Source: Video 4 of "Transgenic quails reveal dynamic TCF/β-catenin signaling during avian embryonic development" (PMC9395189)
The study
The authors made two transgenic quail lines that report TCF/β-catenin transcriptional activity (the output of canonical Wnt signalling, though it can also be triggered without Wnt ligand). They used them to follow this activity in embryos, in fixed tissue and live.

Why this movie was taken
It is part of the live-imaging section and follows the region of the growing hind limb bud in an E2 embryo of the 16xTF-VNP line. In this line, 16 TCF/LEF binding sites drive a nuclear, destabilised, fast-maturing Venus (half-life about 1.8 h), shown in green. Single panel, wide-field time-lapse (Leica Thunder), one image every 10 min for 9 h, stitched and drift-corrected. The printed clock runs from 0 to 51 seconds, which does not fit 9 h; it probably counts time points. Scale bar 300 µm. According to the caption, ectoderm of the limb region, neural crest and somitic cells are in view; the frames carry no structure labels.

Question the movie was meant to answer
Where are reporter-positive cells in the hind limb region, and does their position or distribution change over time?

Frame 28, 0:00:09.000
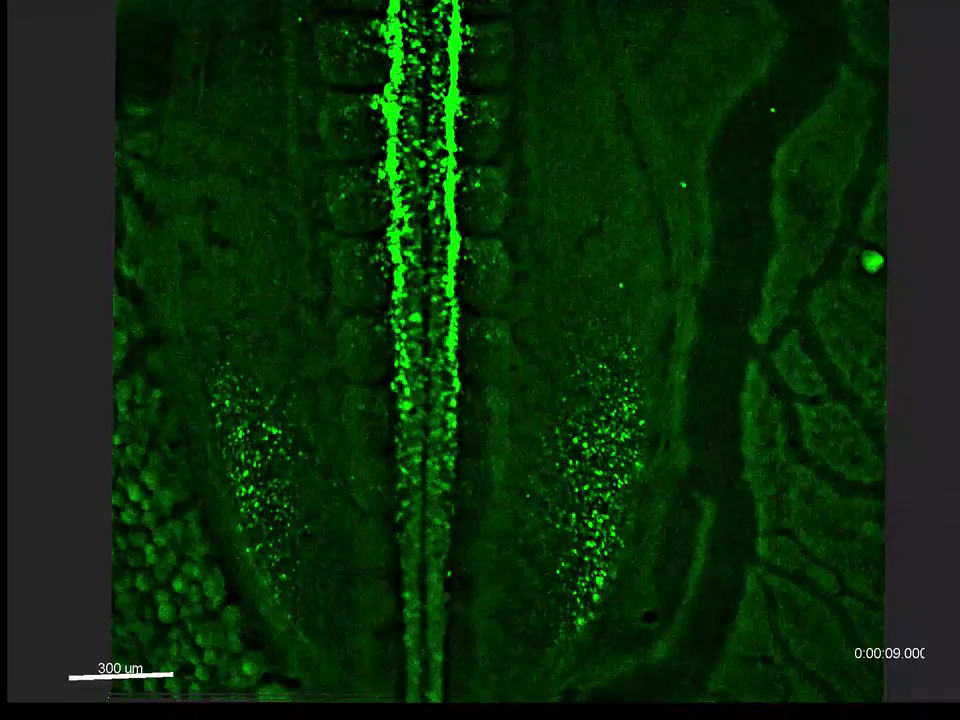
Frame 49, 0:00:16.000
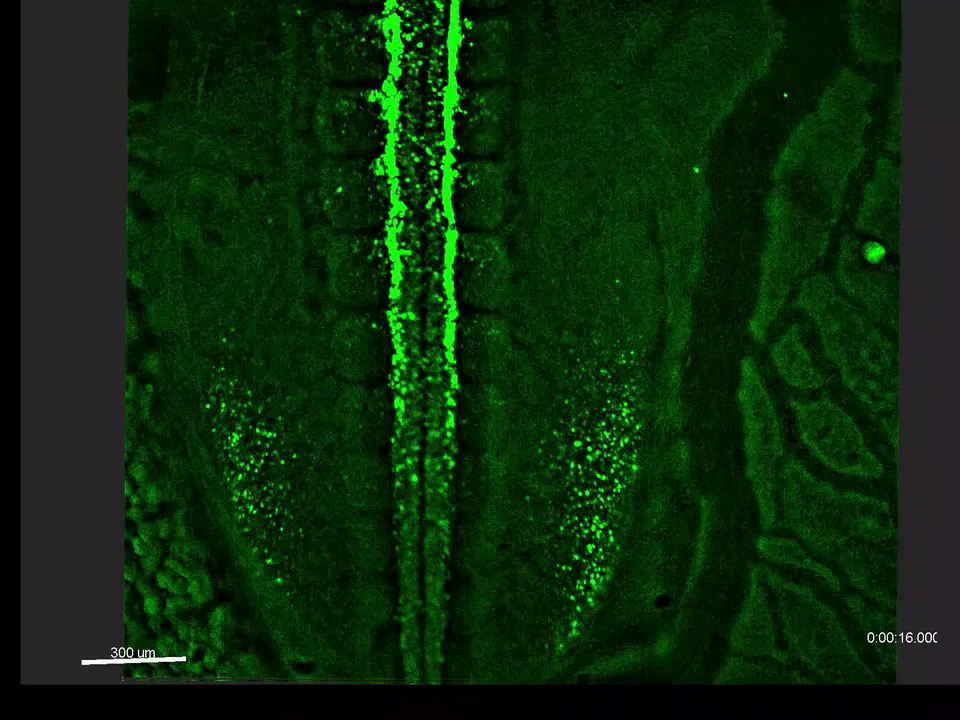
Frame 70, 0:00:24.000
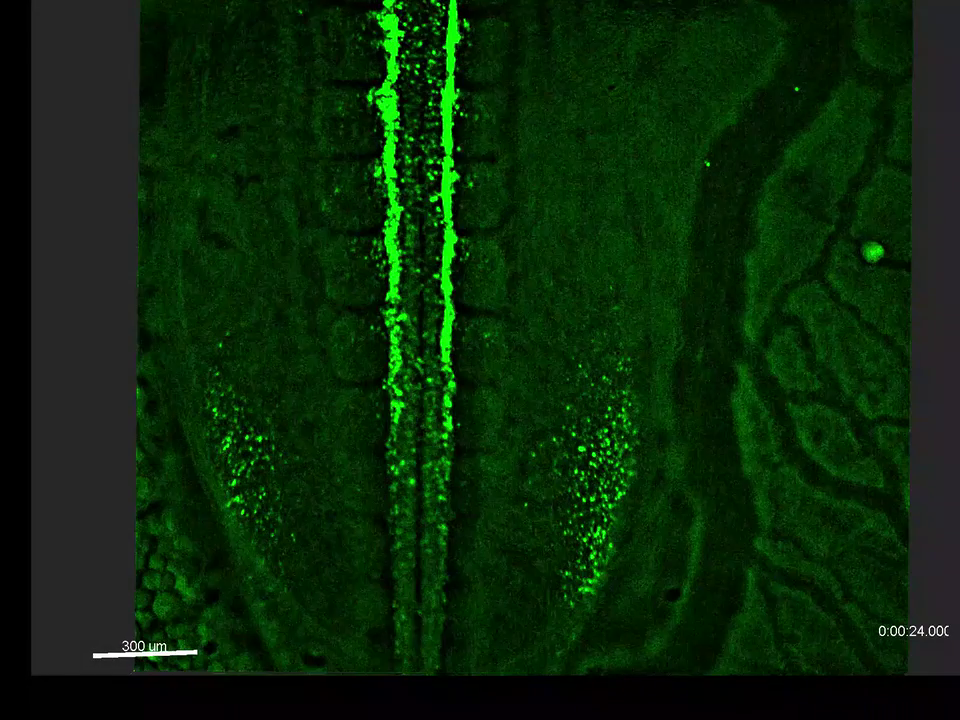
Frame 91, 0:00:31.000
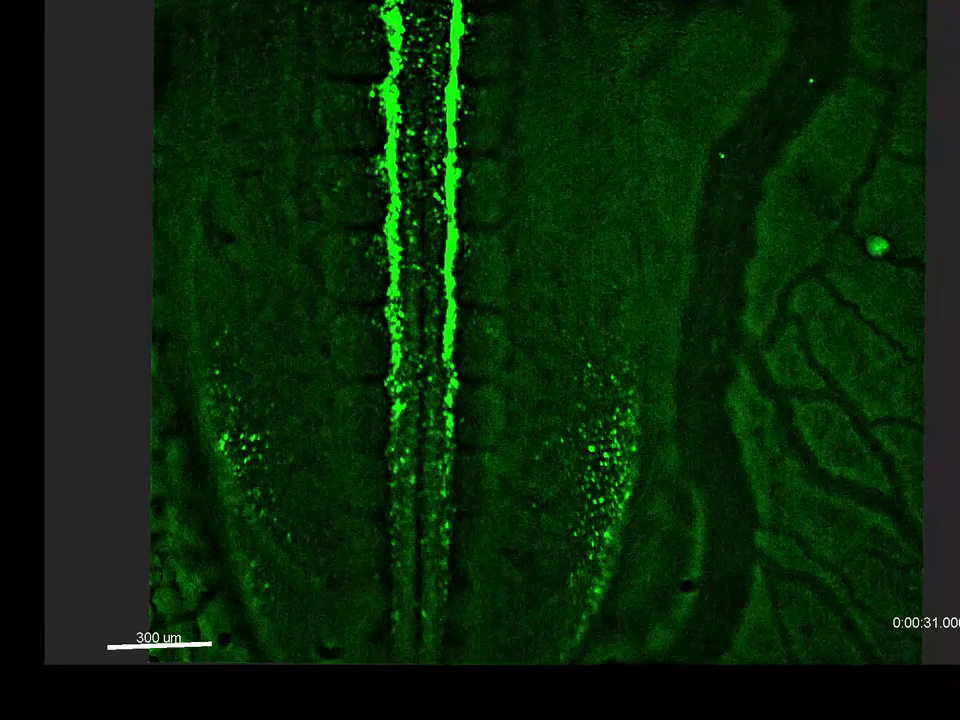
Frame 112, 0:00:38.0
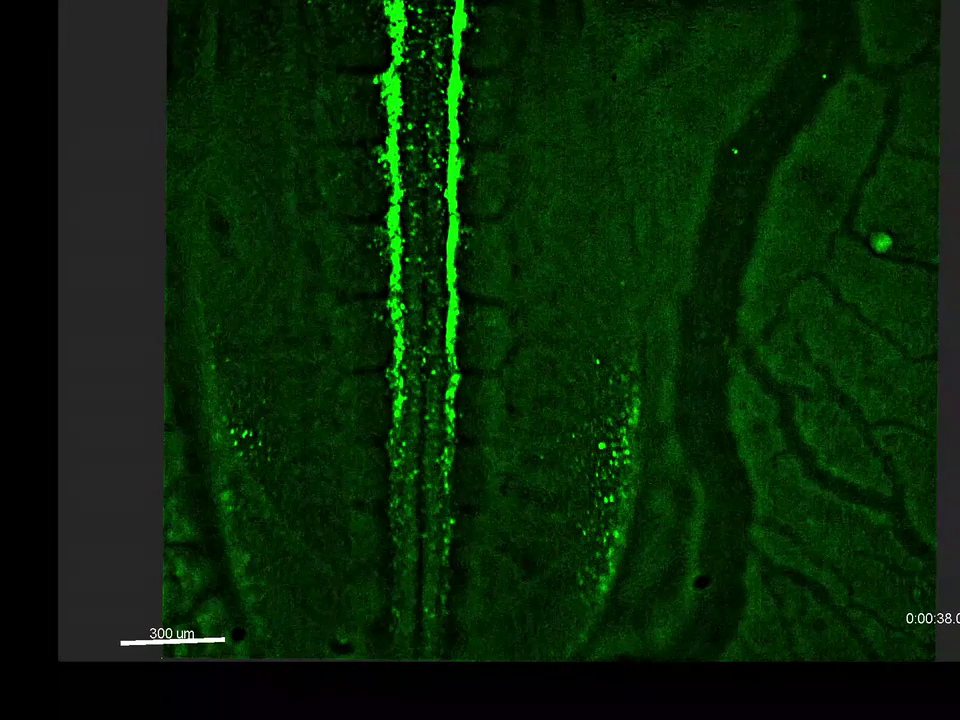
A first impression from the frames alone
Inner neural cells lose reporter while adjacent margins remain intense. Seen: a dense population between the margins at the start thins to sparse nuclei, mostly by about frame 70, while the margins stay bright. Known: a destabilised reporter can reveal shutdown over hours. Inference: this could be refinement of β-catenin output to the margin cells, movement of inner cells out of the focal plane as the tube deepens, or cells joining the margins. Persistent margins argue against uniform bleaching, although saturated margins would hide moderate bleaching.

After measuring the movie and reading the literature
Inner neural tube reporter fades, flanking strips persist
In one quail embryo a Wnt/β-catenin reporter faded over about eight hours between two bright strips beside the neural tube while the strips stayed bright, which echoes the paper's fixed sections, but whether cells switched off, moved or slipped from view cannot be settled here.

What cannot be tested comes first. The movie is one embryo, has no constitutive nuclear marker and no z-stack, and no other movie shows this region live. The cause of the fade therefore stays open.

The fade itself is real in the pixels. Split into six somite-long bands and two sides, inner bright area fell in 12 of 12 regions while strip brightness kept at least 93% of its start in 12 of 12. Eight of those strips are mostly saturated and say little. The four caudal strips are mostly unsaturated, and all four brightened. If counting starts at 2 h, after a small brightness step across the frame, inner area falls in 11 of 12 regions and rises in one. Loss begins before frame 28.

The strips are most likely migrating neural crest and the inner cells dorsal neural tube. That is inferred from position, the caption and the paper's sections.

Uniform bleaching or display change alone does not fit, because the caudal strips rose and two isolated spots stayed above 200 in 51 of 51 images, although those spots may not be Venus. Movement into the strips is at most a contributor: 193 of 238 tracked nuclei barely shifted sideways, but outward shifts outnumber inward ones 32 to 13, and 57 of 202 early track ends lie at the strip edge. Switching off in place is only partly visible: 72 of 238 tracks dimmed by more than 30%, 64 brightened by more than 10%, and of 145 tracks ending inside the tube only 48 had clearly dimmed. The population dims, but most single nuclei were not followed to extinction.

Two results favour an imaging or culture contribution. The six bands differ in somite age, yet faded with half-times of 2.3 to 3.8 h in no axial order, whereas maturation read from the paper's sections predicts a wave. Limb nuclei and an isolated blob also dimmed, and the left half of the tube faded more than the right in 6 of 6 bands, as tilt might give.

I put loss of reporter output in dorsal tube cells at about 45%, focus, bleaching or culture effects at about 40%, and movement at about 12%. The main biological pattern, weak dorsal tube beside strong crest, is already in the source paper's text and Figs 2 and 5; the fade in Video 4 is not described there. Nearest other work is on crest Wnt reporters and loss of BMP response. What is new is a live view in one embryo, of modest interest until repeated with a marker and unimaged siblings.

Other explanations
1) Focus or depth change, bleaching, or culture decline affecting weaker cells, with strips shielded by saturation or by new bright crest cells (main cause about 40%). For: no axial order, limb and blob dimming, rostral strip narrowing, and a left-right difference in 6 of 6 bands that tilt could give. Against: 4 of 4 caudal strips brightened; somite grooves stay visible; two spots above 200 in 51 of 51 images, though they may be debris rather than Venus and so test exposure and display more than bleaching.
2) Inner cells move out to the strips (main cause about 12%, and a likely minor contributor). For: 32 outward against 13 inward shifts; 57 of 202 early track ends at the strip edge; crest does leave the dorsal tube (established). Against: 193 of 238 barely shift and strips do not widen. Fast cells and cells fusing into saturated strips would be missed.
3) Overlying ectoderm losing reporter (about 3%): Fig 2 supplement 2 shows bright ectoderm above the tube, but the inner nuclei keep to tube width with a dark midline.
4) Uniform bleaching or rescaling alone: does not fit the caudal strips, 4 of 4 rising.

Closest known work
Nearest: PMC9395189 (source, opened): same line, faint dorsal tube beside strong crest in fixed sections at different levels. What is left is only the live fade in one embryo and its lack of axial order. PMC6589182 (opened): destabilised 12xTOPFLASH reporter active in premigratory and emigrating avian crest; no time course of loss in the passages read. PMC4806459 (opened): nascent avian roof plate loses BMP response as crest production ends; same kind of loss, different pathway, E2 to E3. PMC8070085 (opened, review): crest-to-roof-plate transition. PMC8993216 and PMC10482005 (abstract openings only): end of crest production; early then later Tcf activity in spinal cord.

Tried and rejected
Uniform dimming: predicted caudal strip levels far below those seen, 4 of 4 rising. Mass lateral migration: 193 of 238 tracks shift 5 px or less, with a synthetic positive control. Axial wave: not found in 6 bands. My earlier wording 'individual nuclei dim in place' was withdrawn as a general statement: only 72 of 238 tracks dim by more than 30%. Cumulative 2D registration was replaced by groove tracking, since rostral and caudal tissue move by different amounts.

